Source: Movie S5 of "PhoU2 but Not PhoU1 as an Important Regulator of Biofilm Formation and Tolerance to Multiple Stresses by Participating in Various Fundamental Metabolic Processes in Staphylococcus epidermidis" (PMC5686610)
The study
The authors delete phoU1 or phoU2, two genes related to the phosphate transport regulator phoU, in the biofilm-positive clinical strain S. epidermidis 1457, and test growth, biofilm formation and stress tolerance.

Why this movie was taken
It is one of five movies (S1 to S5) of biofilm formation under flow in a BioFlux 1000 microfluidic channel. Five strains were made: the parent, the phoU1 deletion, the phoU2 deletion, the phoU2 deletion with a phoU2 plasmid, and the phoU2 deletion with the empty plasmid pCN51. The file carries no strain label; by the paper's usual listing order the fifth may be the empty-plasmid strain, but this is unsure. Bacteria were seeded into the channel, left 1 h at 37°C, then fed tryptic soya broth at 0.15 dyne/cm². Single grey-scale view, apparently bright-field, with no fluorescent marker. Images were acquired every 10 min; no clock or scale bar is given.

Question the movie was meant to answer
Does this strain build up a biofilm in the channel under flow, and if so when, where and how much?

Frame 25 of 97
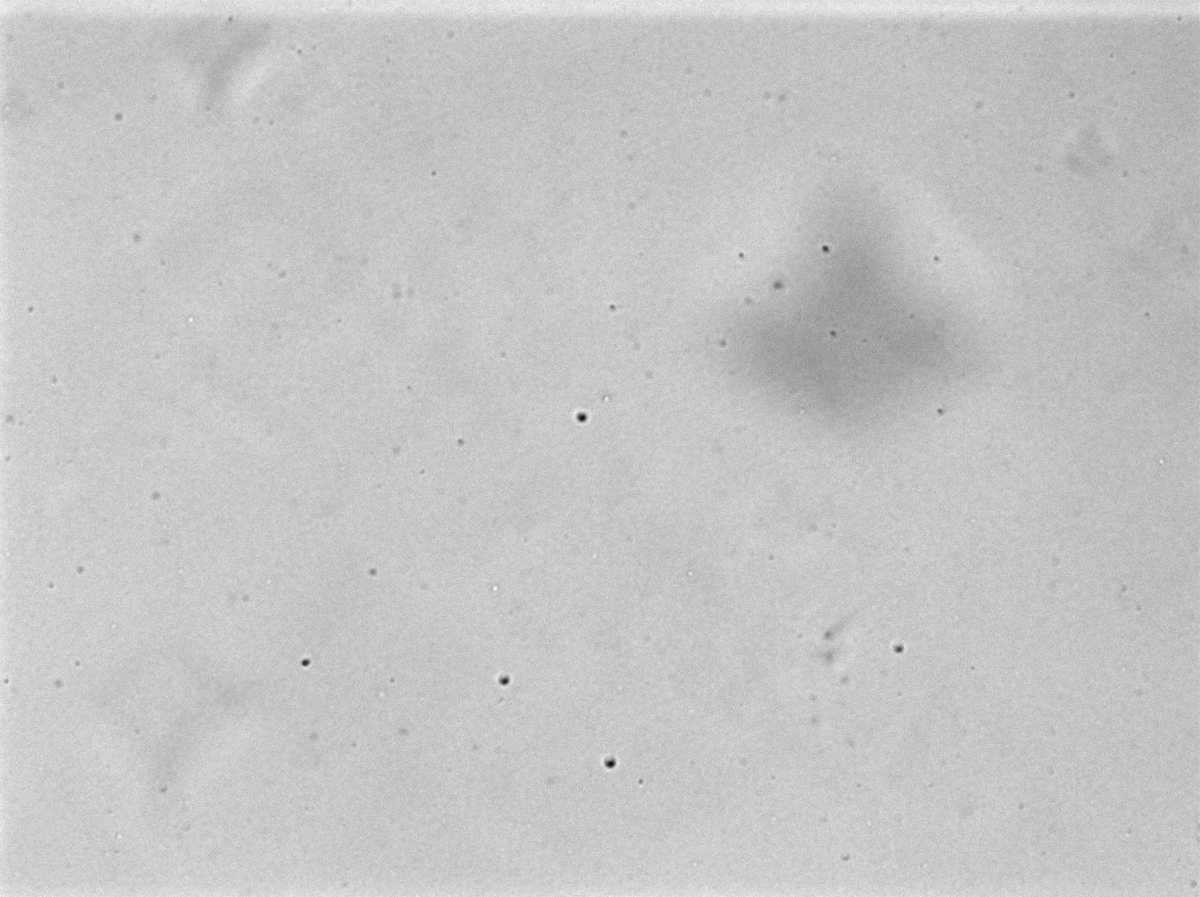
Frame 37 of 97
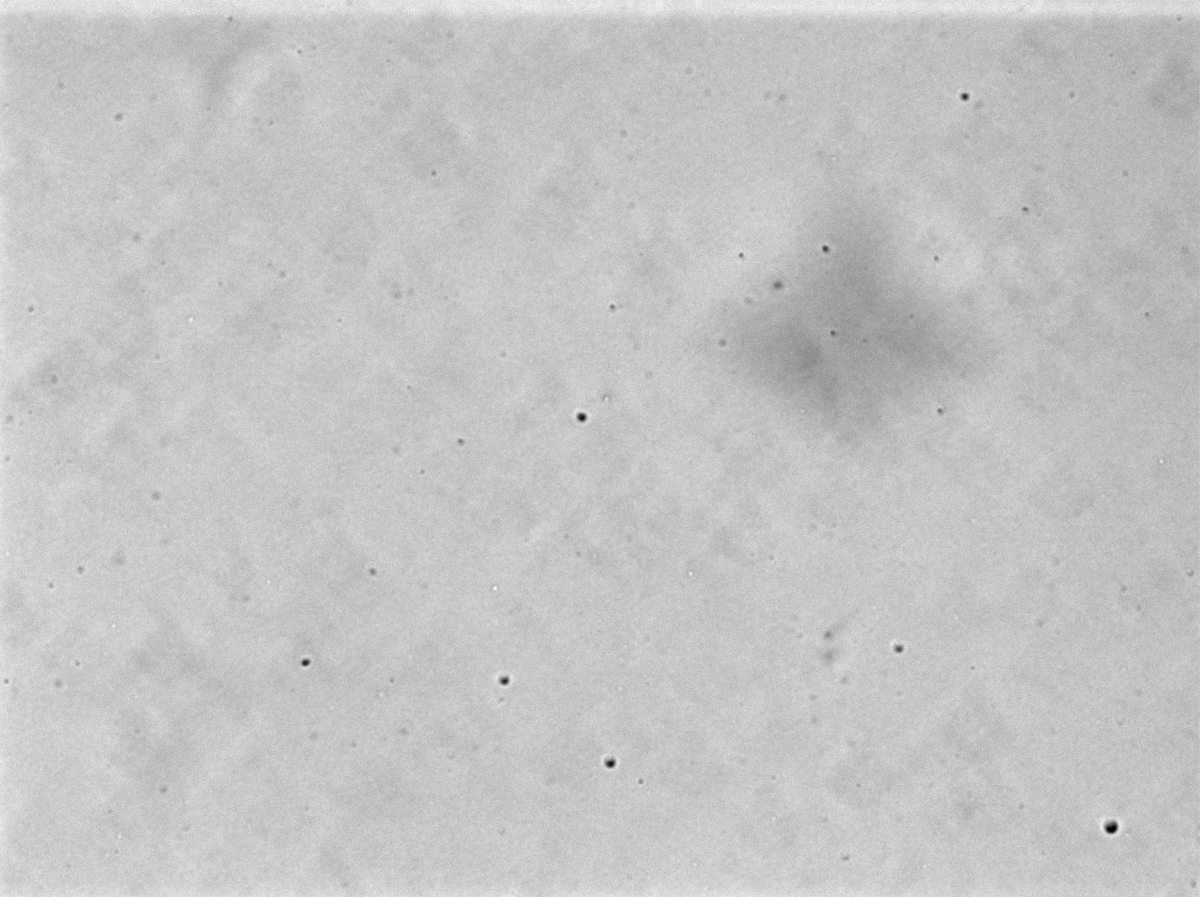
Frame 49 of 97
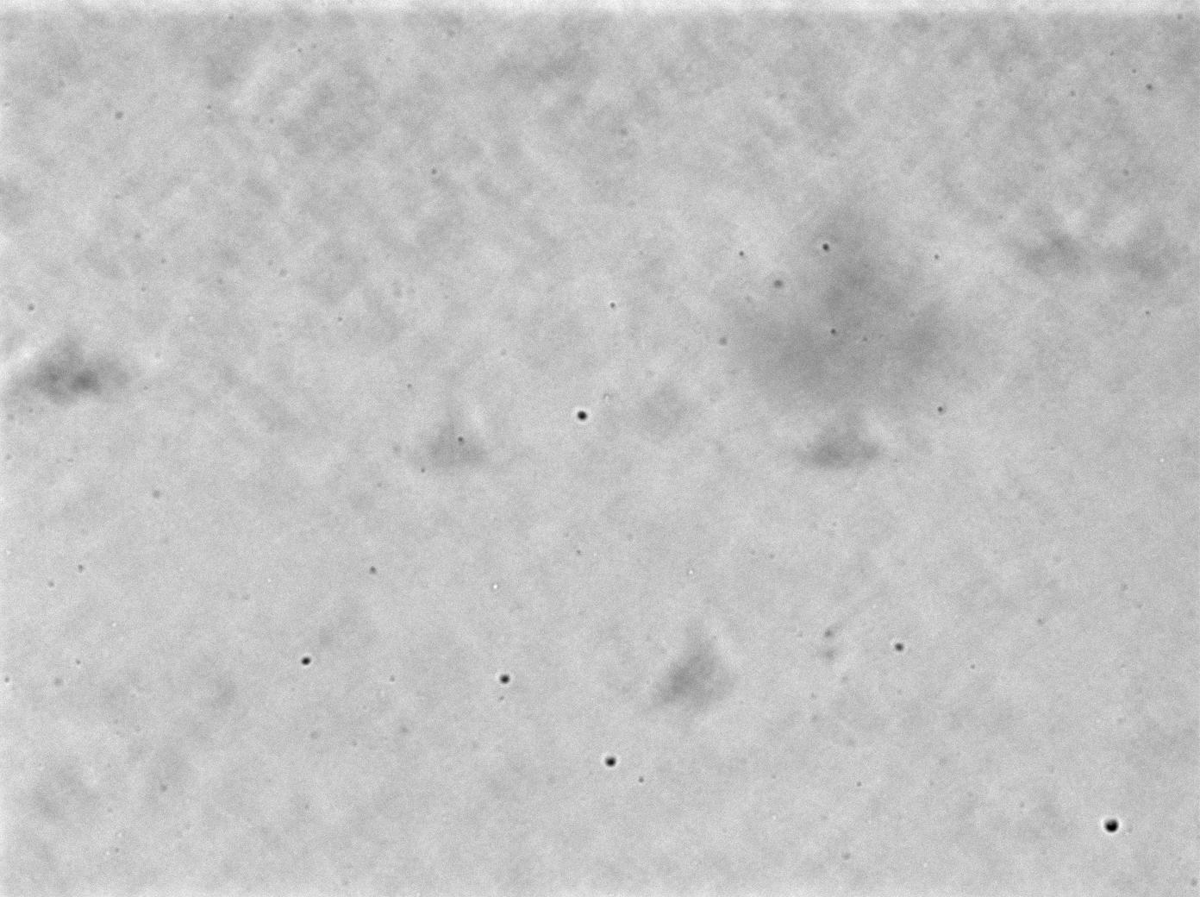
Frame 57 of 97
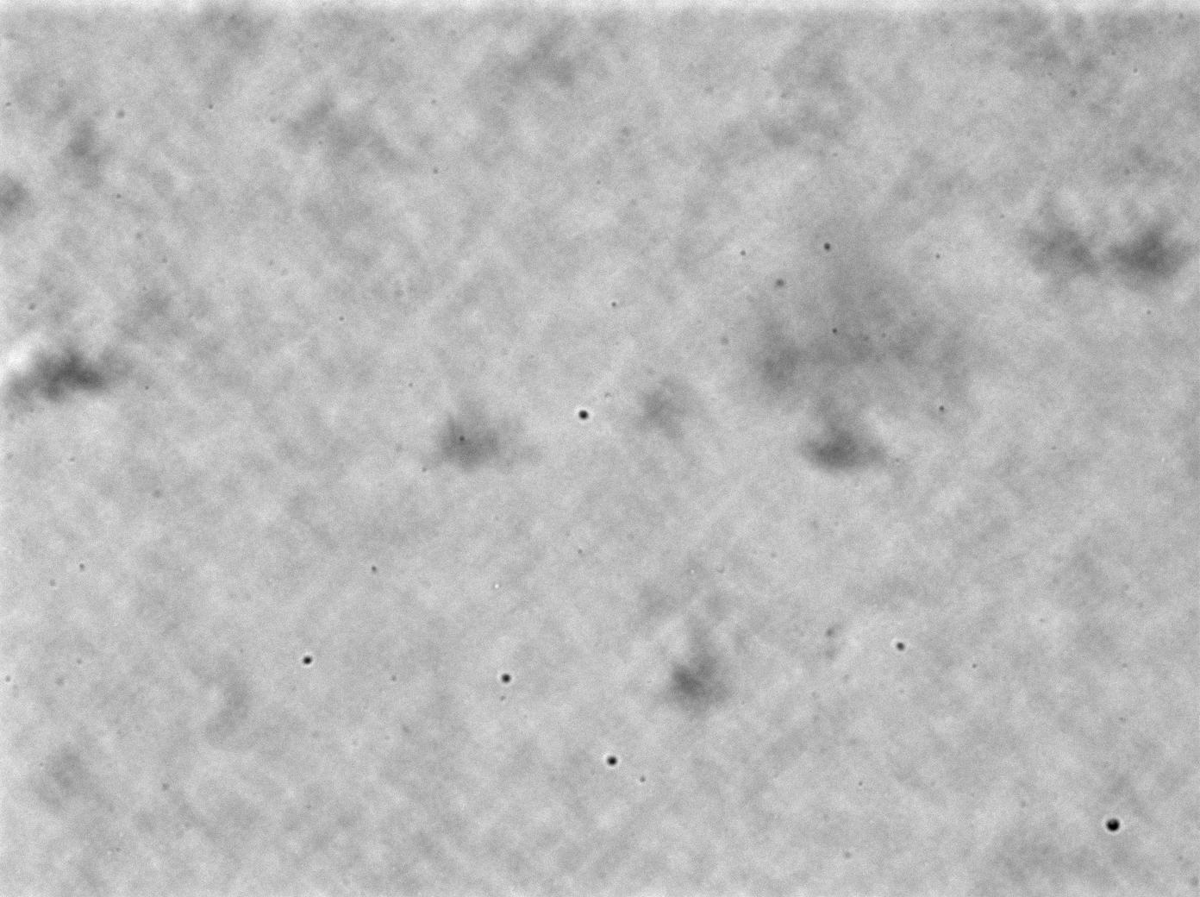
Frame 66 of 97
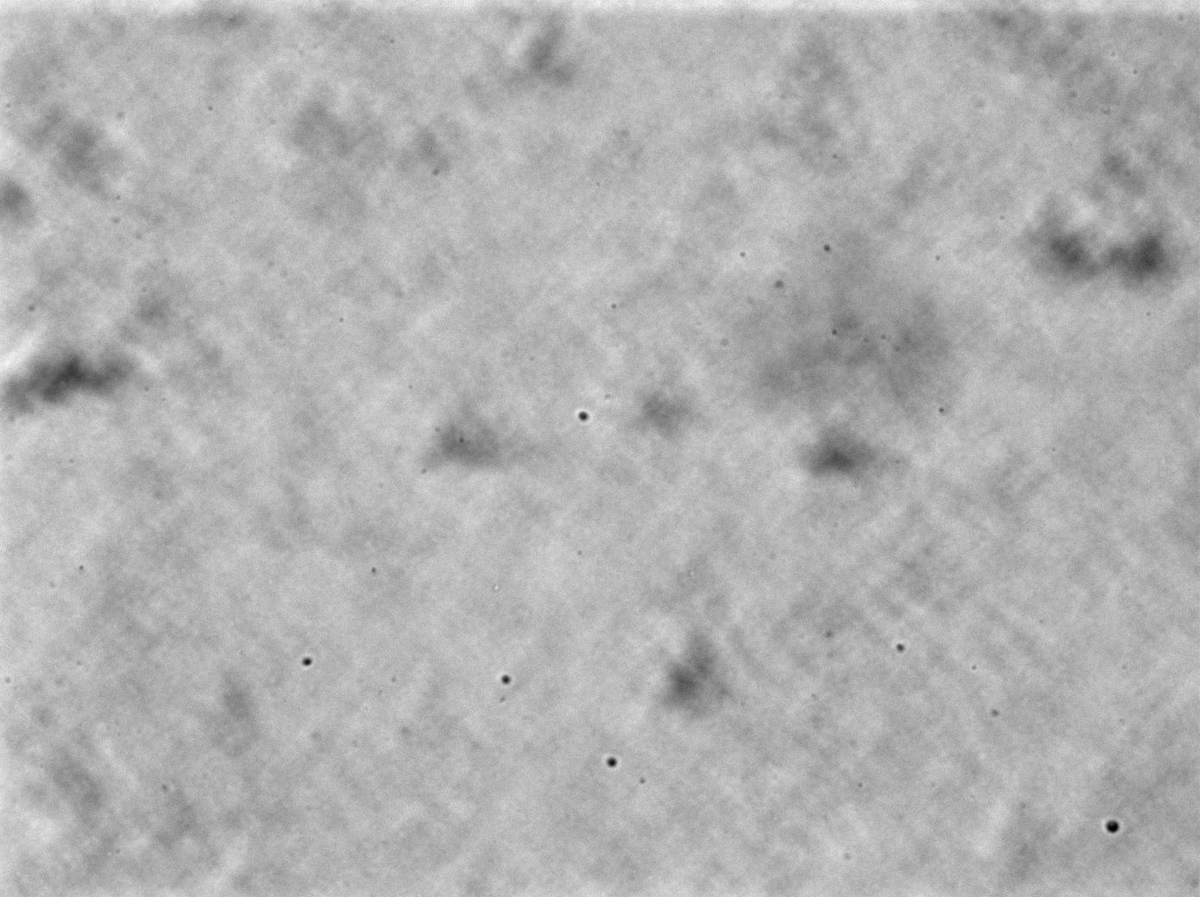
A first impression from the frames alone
Colony founding may be confined to a short pulse of arriving cells. Coarse mottling from transient patches becomes strong near the upper wall in about frames 39 to 50, then looks smoother by frames 53 to 55, while the new colonies remain. Nearly all the prominent colonies first appear within this window. Later changes mostly enlarge existing sites or form weak haze. This suggests that colony number is set by a brief arrival pulse, perhaps shedding from an upstream biofilm, or by a brief adhesive state of the cells, rather than by steady founding over 16 hours.

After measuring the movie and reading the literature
Colonies appear together, but no arrival pulse
In one flow-channel movie, 34 of 43 bacterial colony sites become visible within about three hours, but the passing cells said to have seeded them in a brief pulse keep increasing to the end, so a pulse of arrivals does not explain the timing.

The finding joins two claims: colonies are founded in a short window, and a short pulse of arriving cells causes it. The first partly holds. The second came out against its own test.

The supposed pulse never ends. Mottling between colonies does surge near the upper wall at frames 39-50 and is redrawn every ten minutes. But with colonies masked, its variance late in the movie is 2.5 times that level in the upper half and 6.2 times in the lower half. No spatial scale shows a lasting fall. The smoother look at frames 53-55 is probably a matter of contrast beside dark colonies.

Lasting sites do become visible close together: 34 of 43 at frames 45-64, 7 of 43 later. For strong sites the split is 22 of 26 against 2 of 26. Artificial colonies of full strength were still found 15 of 24 times at frame 80, but faint ones only 6 of 24. The late drop is therefore secure for strong colonies only, and the window runs to about frame 64 rather than 58. What is timed is visibility; the moment the first cell settled is not seen.

Movie S4, in sharp focus, suggests what the mottle is. Single cells rise from about 20 per field at frame 19 to over 1,400 at frame 49 and stay numerous, while hardly any keeps its place for ten minutes. Both main S4 colonies trace back to small groups at frames 5-8, before that crowd. Supply of cells and founding are separate there. That S5 shows the same crowd out of focus is inference; blurring S4 did not reproduce its texture.

How the S5 sites enlarge is unsettled. I first read their darkening as ordinary division. Early fits argue otherwise: 7 of 9 sites doubled in 13-30 minutes over frames 42-50, and a straight line fits at least as well as an exponential in 7 of 9. Capture of passing cells, landing clumps or focus effects may contribute, with large noise. So my reading is a few early-fixed founders enlarging by division plus capture, at about even odds. A short-lived ability to adhere is untested.

The source paper's flow figure plots total area only; its empty-plasmid curve matches S5 in shape. Its attachment figure shows few early attached cells for that strain. The nearest opened paper describes S. aureus towers and passing upstream clusters. What remains new is one out-of-focus field in which new strong colonies become rare while passing cells increase.

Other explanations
1. Brief arrival pulse sets colony number (first reader). For: mottling climbs at frames 35-45 just before onsets; early darkening is fast in 7 of 9 sites, so clumps landing in this window are not excluded. Against: meets its own refutation test; S4 cells also stay numerous. Single-cell pulse 0.05; a short run of landing clumps unrelated to the mottling 0.10.
2. A short-lived ability to hold firmly. For: strong sites fall from 22 of 26 (frames 45-64) to 2 of 26 (65-92) while transients rise. Against: adhesion never measured; rivals 3 and 4 also fit. 0.10.
3. Best sites taken, or haze and existing colonies using the surface or nutrients. For: haze spreads after frame 58. Against: untested. 0.10.
4. Detection: late faint colonies lost in mottle. For: 0.7-strength recovery in empty places falls from 18 to 6 of 24. Against: full-strength recovery is still 15 of 24. 0.15 as the main cause; certainly contributes.
Separate event: threshold area (<140) jumps from 5.5% at frame 92 to 39.6% at 96, after the window; cause untested.

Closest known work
Nearest opened: PMC6637047 (passages), S. aureus in microchannels at 0.15-1.5 dyne/cm2. Same: towers appear hours after flow starts; transient aggregates, thought to come from upstream, are seen in one or two frames. Differs: S. aureus, basal cell layer, shear as the variable; no comparison of site appearance with passing cells in the passages read. What is left as new: in S. epidermidis, one count of site appearance against background turnover, showing that the two part after about frame 64.
PMC12844980 (passages): S. aureus BioFlux 200 growth, exodus and regrowth from surface coverage. Same device family and staged kinetics; differs: total coverage only.
PMC6960292 (abstract opening only): S. aureus exodus, then microcolonies; here no dense layer is seen to leave first.
PMC3856045 (abstract opening only): Pseudomonas biofilms in microfluidic channels shed cells, similar shedding rates across shear; different organism and readout.

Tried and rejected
Unmasked high-pass SD mixed colonies with mottle and was replaced. A coarse-band pulse was sought in four bands and not found. Onset thresholds -0.03, -0.045, -0.06 all put most onsets before frame 65. The claim that sites grow at ordinary division rates was withdrawn after the early-phase fits. Blurring S4 did not copy the diagonal cross-hatching of S5, so calling the mottle defocused cells rests on timing and turnover. Tests that cannot be run: effluent counts, inlet or upstream imaging, adhesion, and replicates of this strain. An S4 site census was not attempted because clusters move and merge.

